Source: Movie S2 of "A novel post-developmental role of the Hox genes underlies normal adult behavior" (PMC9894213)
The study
The authors lower the Hox gene Ultrabithorax (Ubx) by RNAi only after flies emerge as adults, in all neurons or in chosen types such as dopaminergic (TH) neurons, and test what this does to behaviour, including flight, and to neural and muscle activity.

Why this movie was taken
It is the normal-Ubx control for flight muscle imaging; a companion movie shows a fly with Ubx RNAi in TH neurons. The calcium sensor GCaMP6m (green, brighter when calcium rises) is expressed in muscle and viewed in the thorax, at the dorsal longitudinal flight muscles. The control genotype in the related figure is Mef2-LexA, LexAop-GCaMP6m / Tub-Gal80ts; TH-Gal4/FLP; the caption says only "normal fly". The caption describes the recording as during sustained flight. Single panel, one green channel. No clock or scale bar is visible in the frames supplied, and the frame interval is not given; many frames in the file are repeats.

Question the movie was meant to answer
What does the calcium signal in the thoracic flight muscles of a control fly do over the recording, when, and where?

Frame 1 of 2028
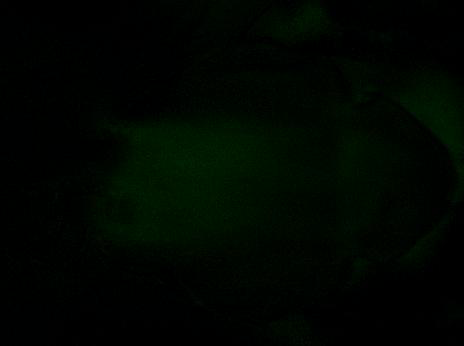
The dorsal longitudinal flight muscles appear to be near calcium rest, with GCaMP6m giving only a faint, even glow along a broad block in the midline of the thorax. The rounded, tapering outline at one end is probably the scutellum, which would make that end posterior. Dim patches beside it could be other muscles or cuticle autofluorescence.

These paired stacks of giant fibres run front to back and, when they shorten, bow the thorax and drive the wings down; the dorsoventral muscles oppose them. From other work, they are asynchronous: five motor neurons per side fire at only a few hertz, while the wings beat near 200 Hz. Each spike releases calcium that keeps the myofibrils primed, and stretch from the antagonist triggers each contraction. GCaMP6m is too slow to follow wingbeats, so it should report the summed motor drive, and calcium should rise and stay up while flight is powered.

Mef2 puts the sensor in muscle, whereas the companion fly loses Ubx in TH neurons. The comparison therefore asks whether dopaminergic neurons, acting upstream, shape flight-muscle activity. This control sets the normal pattern. The dimness suggests that flight drive is absent or low, but one frame cannot separate rest from weak expression.

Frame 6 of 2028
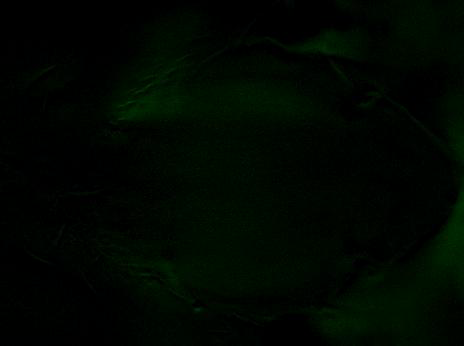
The longitudinal flight muscles show no rise to high calcium yet. GCaMP6m in the midline block instead falls to about half within a few frames, and to about a quarter at its front end. Weak signal appears along the flanks, roughly doubling there, and rises more than tenfold at the front corners, brightest on one side. This flank tissue could be dorsoventral muscle, which sits lateral to the longitudinal block. One reading is that calcium is clearing from the midline fibres after earlier activity just as lateral muscles become slightly active.

Cuticle folds and the thoracic margin become clear at the same moment. Muscle that starts to glow beneath them would light them from inside, so this does not require movement, although the glow beside the scutellum also changes sides and a body shift may contribute. In flight, calcium is raised in both antagonist sets (PMC5263198), so opposite changes would fit brief pre-flight activity, perhaps of steering or jump muscles, better than powered flight.

The first note's resting reading needs softening: a steady baseline should not halve this quickly.

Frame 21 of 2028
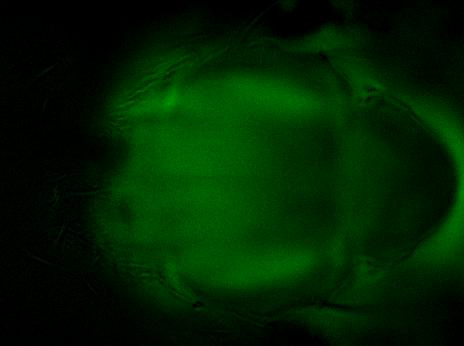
The flight muscles have now switched to high calcium, probably because flight motor drive has started. GCaMP6m rises abruptly on both sides, about sixfold in the middle of the midline block and four- to sixfold in the flank bands beside it. The block then loses about half its signal within some four frames without returning to its starting level, and climbs again. Faint lengthwise banding fits fibres running front to back.

The front corners dim less than the midline during the sag, so uniform lamp flicker is a poor explanation. More likely, the sag reflects a lull in motor spikes, with calcium pumped back into the sarcoplasmic reticulum before further spikes replenish it, though a change in thoracic posture could contribute. By the end the midline is at its brightest. One front corner has faded to about half its peak while the other holds, so the fading corner may be a separate muscle or may have tilted out of view. Tissue around the scutellar rim also brightens strongly.

The shared rise contrasts with the opposite midline and flank changes just before it, so both sets now appear to be driven together. Wingbeats are not visible, so flight remains an inference.

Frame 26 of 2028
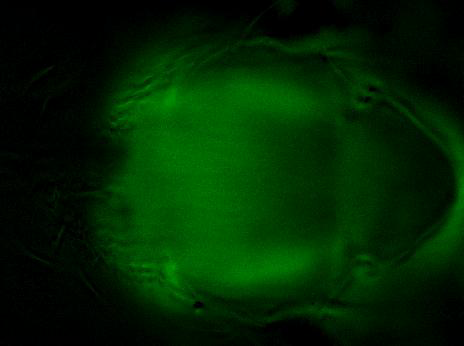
The longitudinal flight muscles hold their calcium high, as expected if motor spikes keep arriving before the sarcoplasmic reticulum can clear each release. GCaMP6m stays bright through the midline block and both flank bands. It rises slightly and becomes more even, with the lengthwise banding softened, so calcium is probably levelling out between neighbouring fibres, although blur could also hide the bands.

At one front corner the signal recovers early in the interval and persists, but cuticle ridges sharpen there at the same moment. That weakens the last note's case for separately driven corner muscles, because a change in focus would explain much of it.

The scutellar margin and its side junctions also sharpen, while the glow just outside them shrinks. The thorax has therefore shifted or deformed while the midline calcium signal held. Working flight muscles would do this by flexing the thoracic box, but no wingbeat is resolved, and a leg or body movement remains possible.

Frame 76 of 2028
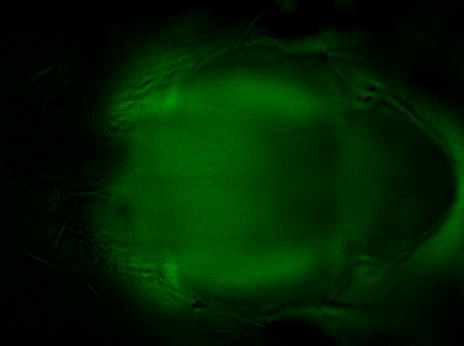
The longitudinal flight muscles hold a calcium plateau, with no return to rest, which fits motor spikes that keep topping up calcium as the sarcoplasmic reticulum removes it. GCaMP6m in the midline block dips by about a tenth early on, recovers, then sags again to end roughly 10 to 15% below its recovered peak, with the flanks following. In other work, flight-muscle calcium follows motor firing rate, so small changes in drive could produce such ripples, but bleaching or lamp variation could too.

The late sag does not stand alone. Tissue around the scutellar rim glows more widely at the same time, first on one side, so a change in body posture may have reduced the light collected from the muscle, or accompanied a brief easing of drive.

Both sides and the front-corner spots brighten and dim roughly with the midline, further weakening my earlier suggestion that the corner muscles are separately driven. The end of the block near the scutellum stays dimmer throughout, probably because the fibres lie deeper or under thicker cuticle there. The thoracic outline barely moves, so sustained calcium here does not by itself demonstrate wingbeats.

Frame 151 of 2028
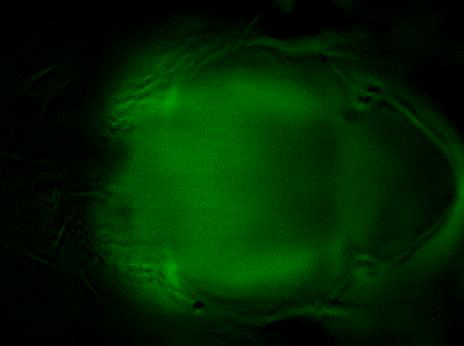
The longitudinal flight muscles keep their calcium high, so release and reuptake are probably still in balance under continuing motor spikes. GCaMP6m in the midline block climbs out of the sag that closed the last interval, dips again by about a tenth around the middle, and recovers to its earlier plateau level; the flank bands stay bright. This recovery argues against bleaching as the cause of the earlier dimming, since bleached sensor would not normally regain its signal.

I would not read the late brightening as stronger drive, because it only restores the earlier level. Over roughly the last third of the interval the scutellar margin also sharpens gradually and the glow outside it shrinks, reversing the spread seen around frame 73. The thorax or the tissue behind it has probably settled back, which could alter the light collected without any change in calcium. Individual motor spikes are not resolved, so steady firing remains an inference.

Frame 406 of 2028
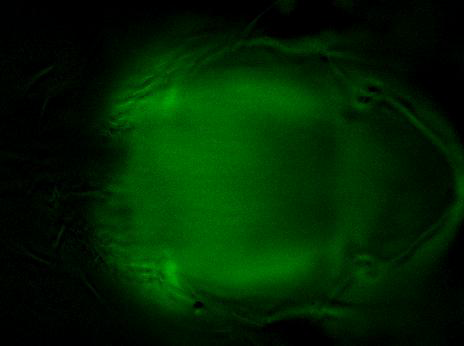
The longitudinal flight muscles stay on their calcium plateau, with no visible return to rest across a stretch longer than everything before it. Holding calcium this long probably requires repeated motor spikes to offset pumping into the sarcoplasmic reticulum, which in asynchronous muscle would keep the myofibrils primed for stretch activation.

The main event is brief. Near frame 265 a glow spreads abruptly around the scutellar rim on both sides, and at the same moment GCaMP6m in the midline block dips by a little under a tenth. Within about four frames the block rebounds to slightly above its earlier level, and the outer glow then shrinks over the next dozen or so frames. A momentary change in body posture could do both by altering the light collected, but a short lull in motor drive followed by renewed spikes would also dip and rebound, and the two cannot be separated here.

Otherwise the pattern is stable: the block stays dim toward the scutellum, with a dark transverse band and a fainter glow behind it. That fits the fibres continuing beneath a cuticular fold toward their rear attachment, though scattered light could produce the rear glow. Wingbeats remain unresolved.

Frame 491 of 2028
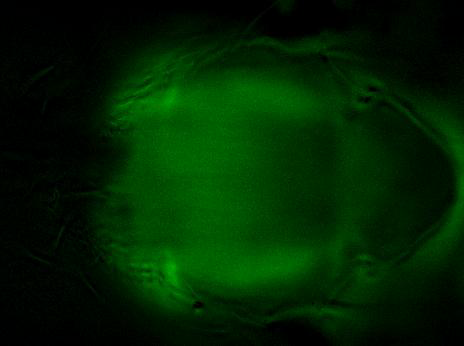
The longitudinal flight muscles keep their calcium plateau for most of the interval, so motor drive to these fibres probably continues.

Near the end, a glow spreads quickly along both sides of the scutellar rim and around its tip, while the scutellum stays dark and its outline moves very little. GCaMP6m in the midline block slips by nearly a tenth as it spreads, and the flanks by less. Because the flight muscles dim rather than brighten, extra light scattered from them is an unlikely source. The abdomen sits just behind this rim and its body-wall muscles should also carry the Mef2-driven sensor, so it may have lifted or bent into view, or its muscles may have gained calcium. The pairing repeats frame 265 and suggests one event affecting both, either a change of body posture that alters the light collected or a brief easing of flight drive as the abdomen moves.

About 20 frames earlier a small dark patch appears within the scutellum, on one side, and fades in a dozen or so frames without any change in the flight muscles; perhaps an internal air or fluid space shifted there.

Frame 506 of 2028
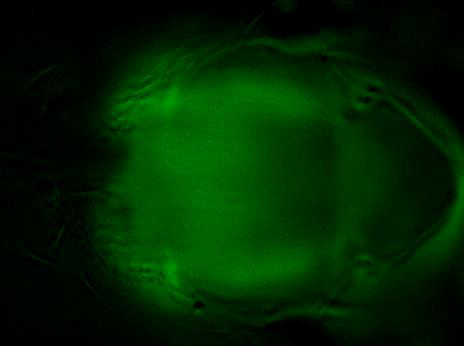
The longitudinal flight muscles hold their calcium plateau, recovering from the small dip that came with the last glow spread, while the tissue behind the scutellum, probably the abdomen, appears to move. GCaMP6m in the midline block dips slightly further in the first few frames, then regains more than a tenth and ends at or just above its usual level.

The glow outside the scutellar rim first persists, then draws in on one side over a few frames. It leaves a narrow band with a fairly distinct outer edge and darkness beyond, while the other side and the tip stay lit. A calcium fall in a stationary muscle should dim it in place rather than pull its border inward, so this favours the abdomen bending or sliding partly under the scutellum over the calcium-rise alternative left open in the last note.

The flight-muscle signal returns as the glow retreats on that side, as it did after frame 265. That links the two, through changed posture or through a short lull and return of drive, but does not choose between these. Flying flies do steer with the abdomen, but a postural adjustment would look the same here, and wingbeats remain unresolved.

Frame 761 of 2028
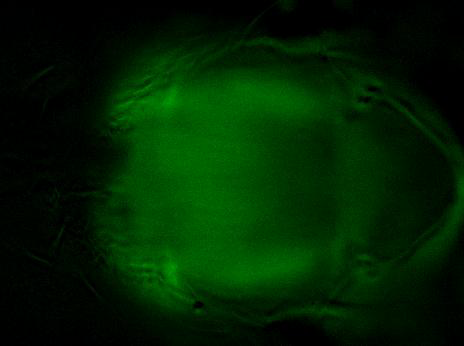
The longitudinal flight muscles stay on their calcium plateau through another long stretch, so release driven by motor spikes probably still balances uptake into the sarcoplasmic reticulum. GCaMP6m in the midline block and both flank bands changes no more than its usual ripple, and left and right remain matched. That symmetry fits shared drive to the two sides, although single spikes or a small left-right difference would not show at this sensitivity.

The probable abdomen behind the scutellum keeps shifting. Its glow persists at first, thins along the rim and around the tip, then partly returns, mainly along one side, without matching changes in the flight muscles. Repeated small changes fit abdominal posture being adjusted independently of flight-muscle calcium, but varying calcium in the abdominal muscles could contribute.

The plateau therefore does not depend on this movement. It is consistent with sustained flight, as the caption states, but wingbeats are still not resolved.

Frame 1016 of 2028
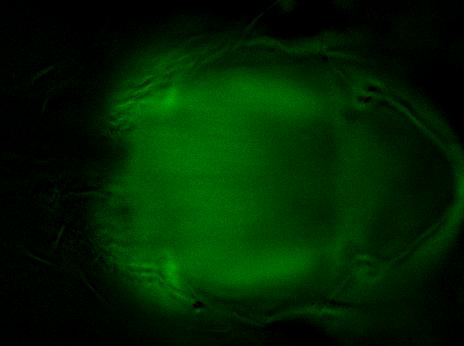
The longitudinal flight muscles show no lasting change in calcium state, and about halfway through the recording they are still on the plateau reached near its start. GCaMP6m in the midline block and both flank bands keeps the same left-right balance, and the dim end toward the scutellum is unchanged. Motor drive has probably not lapsed long enough to let sarcoplasmic reticulum uptake win. Saturated sensor could hide small changes, though, and repeated frames with no clock prevent putting a duration on this.

The probable abdomen becomes more active. Its glow spreads quickly along the scutellar rim several times, near frames 833 and 885 and most widely near 941, and each time draws back over roughly 10 to 20 frames. Near 885 the midline block dips by nearly a tenth and recovers within about four frames. In the other two spreads the flight muscles barely change, although the abdominal excursion near 941 is the largest of the three.

So the abdominal glow and the flight-muscle dips often coincide but are not tightly tied. That argues that simple overlap of light between the two is not the whole explanation, and it adds no direct evidence of wingbeats.

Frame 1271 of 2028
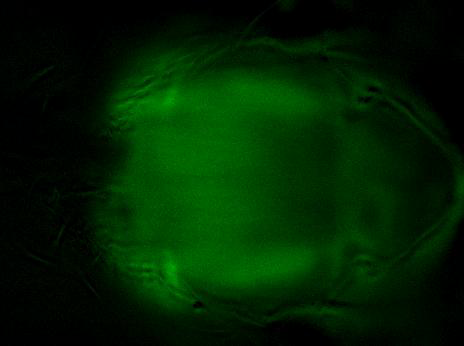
The longitudinal flight muscles stay on their calcium plateau. GCaMP6m in the midline block and flank bands returns to the same level after each small dip, so motor drive has probably continued. The probable abdomen makes one abrupt move near frame 1029, when its glow spreads on both sides of the scutellar rim; it stays broad for about 90 frames and then narrows slowly.

The new event is inside the scutellum, on one side of the midline. From about frame 1180 darkness pushes into the faint glow behind the transverse band, and over some 20 frames that patch loses about a quarter of its brightness relative to the tissue in front. Signal then appears on its rear side, enclosing it as a dark oval, and by about frame 1245 its centre has regained its former relative brightness while the rim persists. The change is local and the scutellar outline barely moves, so a tracheal air sac or haemolymph space shifting beneath the cuticle, and redirecting light from nearby muscle, is my best guess. A similar fainter patch came and went near frame 469. The wing hearts, small pumping muscles under the scutellum, could also add signal if they carry the sensor, but no beat is resolved.

This reshaping weakens my earlier view that the rear glow simply shows flight fibres continuing beneath a fold.

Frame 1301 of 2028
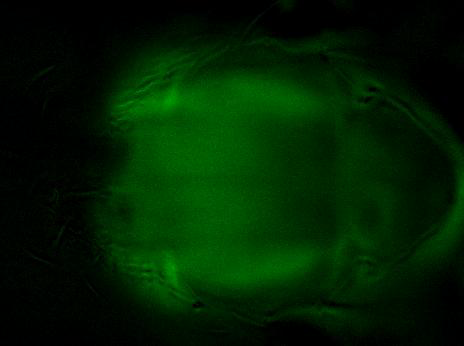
The longitudinal flight muscles remain far above rest, but their plateau eases slightly. GCaMP6m in the midline block drops from a brief high at the start, and over the second half lies about a tenth below the level it has mostly held; the flank bands fall by a little less. The two sides fall together and no region drops out, so this could be a modest easing of motor drive, which other work links to flight-muscle calcium and power (PMC5263198).

The thorax gives a reason for caution. At the same time the ridges at the front corners and the scutellar side junctions change in sharpness, moving part of the way toward their appearance before the plateau settled. A small change in tilt or depth could therefore account for the lost light.

The probable abdomen shifts as well. Along one side of the scutellar rim its diffuse glow gathers, from about mid-interval, into a brighter, narrower band with a clearer outer edge and darkness beyond, though the band wavers. This fits abdominal tissue bending closer under the scutellum. The dark oval inside the scutellum stays in place, which suits a fairly stable air sac or fluid space better than a contracting wing heart, but does not exclude one.

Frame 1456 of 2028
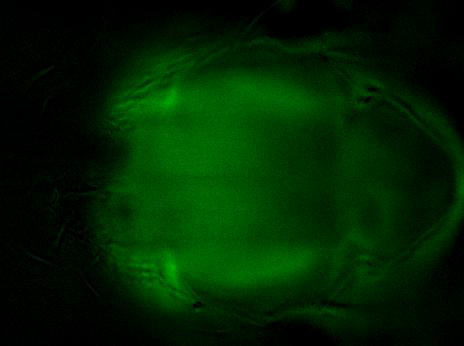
The longitudinal flight muscles regain most of the signal they lost just before, so motor spikes are probably still offsetting uptake into the sarcoplasmic reticulum. GCaMP6m in the midline block rises by about a tenth over the interval, mostly early, and the two sides remain matched. The recovery shows that the preceding easing was neither bleaching nor run-down of the muscle, though posture could explain it as well as drive.

The probable abdomen changes posture again. The glow concentrated along one side of the scutellar rim thins early and stays thin, flares briefly near frame 1421, and by the end is more diffuse, while the opposite side gains a broader band in the last few frames. Both sides and the tip are then lit more evenly, with the rim almost still. This redistribution fits an abdomen swinging back toward the midline after bending to one side, although unequal calcium changes in left and right abdominal muscles could look similar. Other work links sideways abdominal bending to steering in flight, but nothing here shows a turn.

The dark oval in the scutellum stays in place and only softens, so it does not appear to follow the abdominal shift.

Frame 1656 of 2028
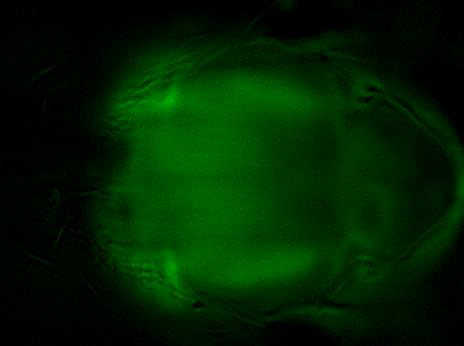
The longitudinal flight muscles remain on their calcium plateau through most of this stretch. GCaMP6m in the midline block and flank bands varies little and the sides remain matched, so motor spikes are probably still balancing uptake into the sarcoplasmic reticulum.

The probable abdomen first draws in: its glow thins around the scutellar rim on both sides, reaching a low about a third of the way through, and stays thin until near frame 1605. It then spreads abruptly within about four frames on both sides and around the tip. At that moment the midline block loses nearly a tenth of its signal, and it recovers over the next four to eight frames as the outer glow retreats to narrow bands with clearer outer edges.

This repeats the pairing seen near frames 265 and 489. The abdomen probably lifts or slides out from under the scutellum and returns, while the flight-muscle signal dips because drive briefly eases or because the whole body shifts against the optics. A dip shared by midline and flanks fits either reading. The scutellar oval persists, again suggesting a stable internal space unaffected by this movement.

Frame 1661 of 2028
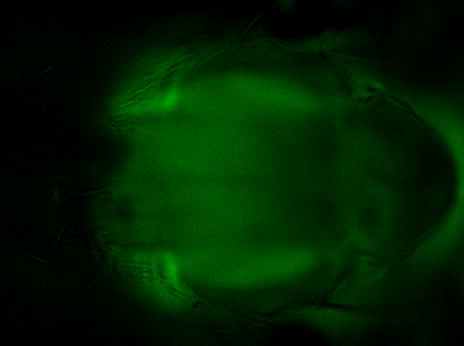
The longitudinal flight muscles dip while the thorax and the probable abdomen change posture abruptly. Within about five frames GCaMP6m falls some 13% in the midline block, slightly more at its front, and about a tenth in both flank bands. This is the deepest drop since the plateau began, yet it stays far above rest, and one front corner holds its signal.

The narrow bands beside the scutellum spread into broad, diffuse glows on both sides and lose their outer borders. The scutellar rim and side junctions lose sharpness, and the front of the thorax moves by a very small amount. In these places the thorax looks again much as it did around frames 13 to 21, before the plateau settled. One reading is that flight faltered for a moment, with the thorax returning toward its pre-flight set, the abdomen dropping or swinging out, and calcium beginning to fall as motor spikes paused. A jolt or body shift that only changed focus and light collection could produce much the same picture, and wingbeats are not resolved.

The step resembles those near 265, 489 and 1609 but changes the thorax more. Flight-muscle signal and body posture are therefore not independent. The scutellar oval persists.

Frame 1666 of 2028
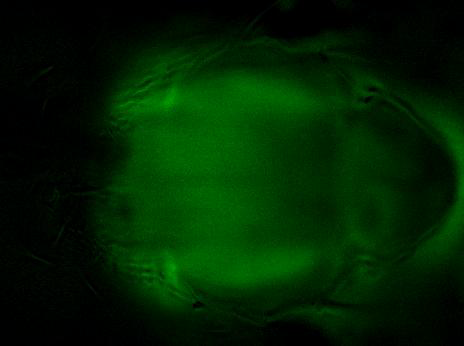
The longitudinal flight muscles recover quickly from the dip, and the thorax returns to its plateau posture. GCaMP6m rises by about 11 to 13% along the whole midline block and in both flank bands, regaining most of what was lost. The front, middle and rear of the block rise together, so no new front-to-back calcium difference develops inside the fibres. Each longitudinal fibre is one giant cell, and such even behaviour is what shared motor drive, or a change in the light collected from the whole block, would give.

Cuticle ridges and the scutellar side junctions sharpen again and the small shift of the thorax reverses, while both front-corner spots weaken slightly against the brightening block. Posture and signal therefore fall and recover together. If motor spikes paused, they resumed before much calcium was pumped away; if not, the dip was a movement effect. These frames cannot separate the two.

The glow outside the scutellar rim largely persists, so the probable abdomen has not yet returned to its earlier position and recovers more slowly than the thorax. Wingbeats remain unresolved.

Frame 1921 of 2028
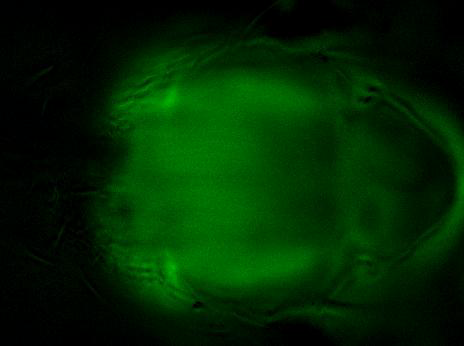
The longitudinal flight muscles remain on their calcium plateau close to the end of the recording, so motor spikes are probably still offsetting uptake into the sarcoplasmic reticulum. GCaMP6m in the midline block finishes its recovery within about a dozen frames, reaching slightly above its level before the dip, and holds there with no sign of run-down. The front-to-back profile of the block is the same as before.

One interruption stands out near frame 1849. The midline block loses several per cent within about four frames, the scutellar side junctions and front ridges again take on their pre-plateau look, and glow spreads at the scutellar rim. By about four frames later, signal and thorax are back. This closely repeats frame 1661, so these may be momentary falterings of flight drive and posture, although a body jolt that changes the light collected would look similar.

The probable abdomen draws back only unevenly. Its broad glow flares near frames 1733, 1745 and 1785, and is narrower on average in the second half, though it widens again at the end. This contrasts with the rapid return of the thorax after each dip.

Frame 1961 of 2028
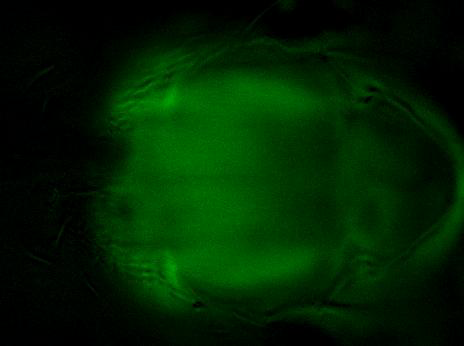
The longitudinal flight muscles stay on their calcium plateau with the end of the recording near. GCaMP6m in the midline block starts from a brief bright flicker and then varies no more than its usual ripple; the two sides remain matched and the front-to-back profile is unchanged. Motor spikes are therefore probably still replacing the calcium taken back into the sarcoplasmic reticulum, though neither spikes nor wingbeats are resolved.

The probable abdomen moves out briefly and then back. Its glow strengthens on both sides of the scutellum over the first ten or so frames, then narrows toward the rim on both, leaving more darkness beyond it on one side and a more diffuse band on the other. This uneven change suits an abdomen sliding back under the scutellum with a slight sideways bend, although unequal calcium in its left and right muscles could contribute. The flight-muscle signal does not follow this slower movement, unlike the abrupt events near 1661 and 1849. The rim and the oval inside the scutellum hardly move, so the thorax itself has probably kept its posture.

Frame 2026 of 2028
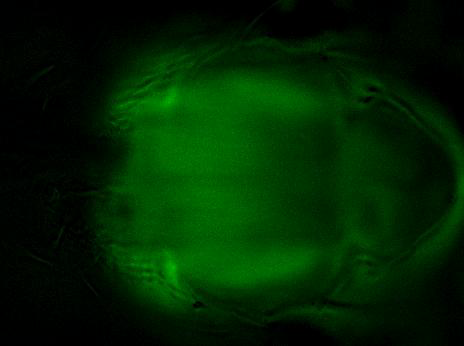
The longitudinal flight muscles end the recording still on the calcium plateau they reached within its first 25 or so frames, so motor drive has probably continued to the last frames. GCaMP6m in the midline block and flank bands stays within its usual ripple, the two sides remain matched, and the dim zone toward the scutellum is unchanged. The probable abdomen makes only small shifts: its glow along the scutellar rim thickens slightly and wavers, so its inward return has stalled. The scutellar oval stays in place.

Across the movie, this control fly therefore shows one abrupt calcium rise, on both sides, with no return to rest. The plateau is broken only by brief dips of about a tenth, several of them paired with sudden changes in posture and followed by recovery within a few frames. That fits sustained drive in asynchronous muscle, perhaps with momentary falterings, and the caption's sustained flight. Because no full offset is recorded, the movie cannot show how fast calcium clears when drive stops, and wingbeats were never resolved. Any role for dopaminergic Ubx must come from the companion fly.

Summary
Drosophila flight muscle is asynchronous. In other work, slow motor spikes (about 3 to 12 per second in each longitudinal-muscle motor neuron, PMC10232364) keep calcium high enough for stretch activation, while the antagonist muscles set the much faster wingbeat. GCaMP6m should therefore report summed motor drive rather than single strokes. There is no clock, so times are frame numbers.

The dorsal longitudinal muscles began dim (frame 1), and their signal halved by about frame 5 as the flanks and front corners lit slightly. Calcium then rose abruptly in the midline block and both flank bands, lost about half its signal near frame 13, and climbed again to a plateau by about frame 25. It held there to frame 2026 with matched sides, an unchanged front-to-back profile and no run-down, probably because repeated spikes offset uptake into the sarcoplasmic reticulum. The plateau was broken by dips of roughly a tenth near frames 265, 493, 885, 1609, 1661 and 1849, each recovering within about 4 to 12 frames and each paired with a spread of glow from tissue behind the scutellum, probably the abdomen. At 1661 and 1849 the thorax also returned briefly toward its pre-plateau posture. A slower easing of about a tenth came near frame 1300. A dark oval formed in the scutellum between about frames 1180 and 1245 and persisted.

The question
In this control fly, the flight-muscle calcium signal rises once, mostly between frames 5 and 25, on both sides and along the longitudinal block. It then stays high to the end, with only brief shallow dips and no return to rest. Frame 1 against frame 151 shows the rise; frames 151, 1016, 1656 and 2026 show the plateau. The signal is weaker toward the scutellum, probably because of depth or overlying cuticle.

The movie answers when and where clearly, but the cause only partly. Wingbeats and motor spikes are not resolved, a change in illumination could contribute to the onset, and saturated sensor could hide fluctuations. The companion Ubx RNAi movie has the same number of frames and shows what is missing here: its muscle signal rises in separate bouts and falls back close to darkness, roughly halving every four frames once a bout ends. Against that, the control's unbroken plateau is striking, but one fly of each kind cannot establish what Ubx does.

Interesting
First, calcium sagged and recovered before settling (frames 9 to 21). This could be a lull in motor spikes as flight starts. I have moderate confidence, because the signal halved in about four frames, close to the rate at which the companion fly's signal falls when a bout ends, but posture was also changing. Muscle recordings made with wingbeat tracking and a calcium-insensitive reference fluorophore would test it.

Second, the brief plateau dips coincided with sudden posture changes, most clearly at frames 1661 and 1849. They may be momentary falterings of flight, with drive and posture failing together and then recovering. I am confident that the dips and the posture changes coincide, but my confidence that calcium itself fell is low, since movement alone could change the light collected. Slower or smaller abdominal shifts, and the large one near 941, left the flight muscles almost unchanged, so abdominal posture is at least partly separate from flight power. High-speed wing video with a reference fluorophore would decide.

Third, a dark oval with a brighter rim formed on one side of the scutellum and lasted, and a fainter patch came and went there near frame 469. It could be an air sac or fluid space displaced during prolonged activity, or tissue near a wing heart. I am fairly sure it appeared, but unsure what it is. Micro-CT or a tracheal marker, plus fast imaging of labelled wing hearts, could identify it.

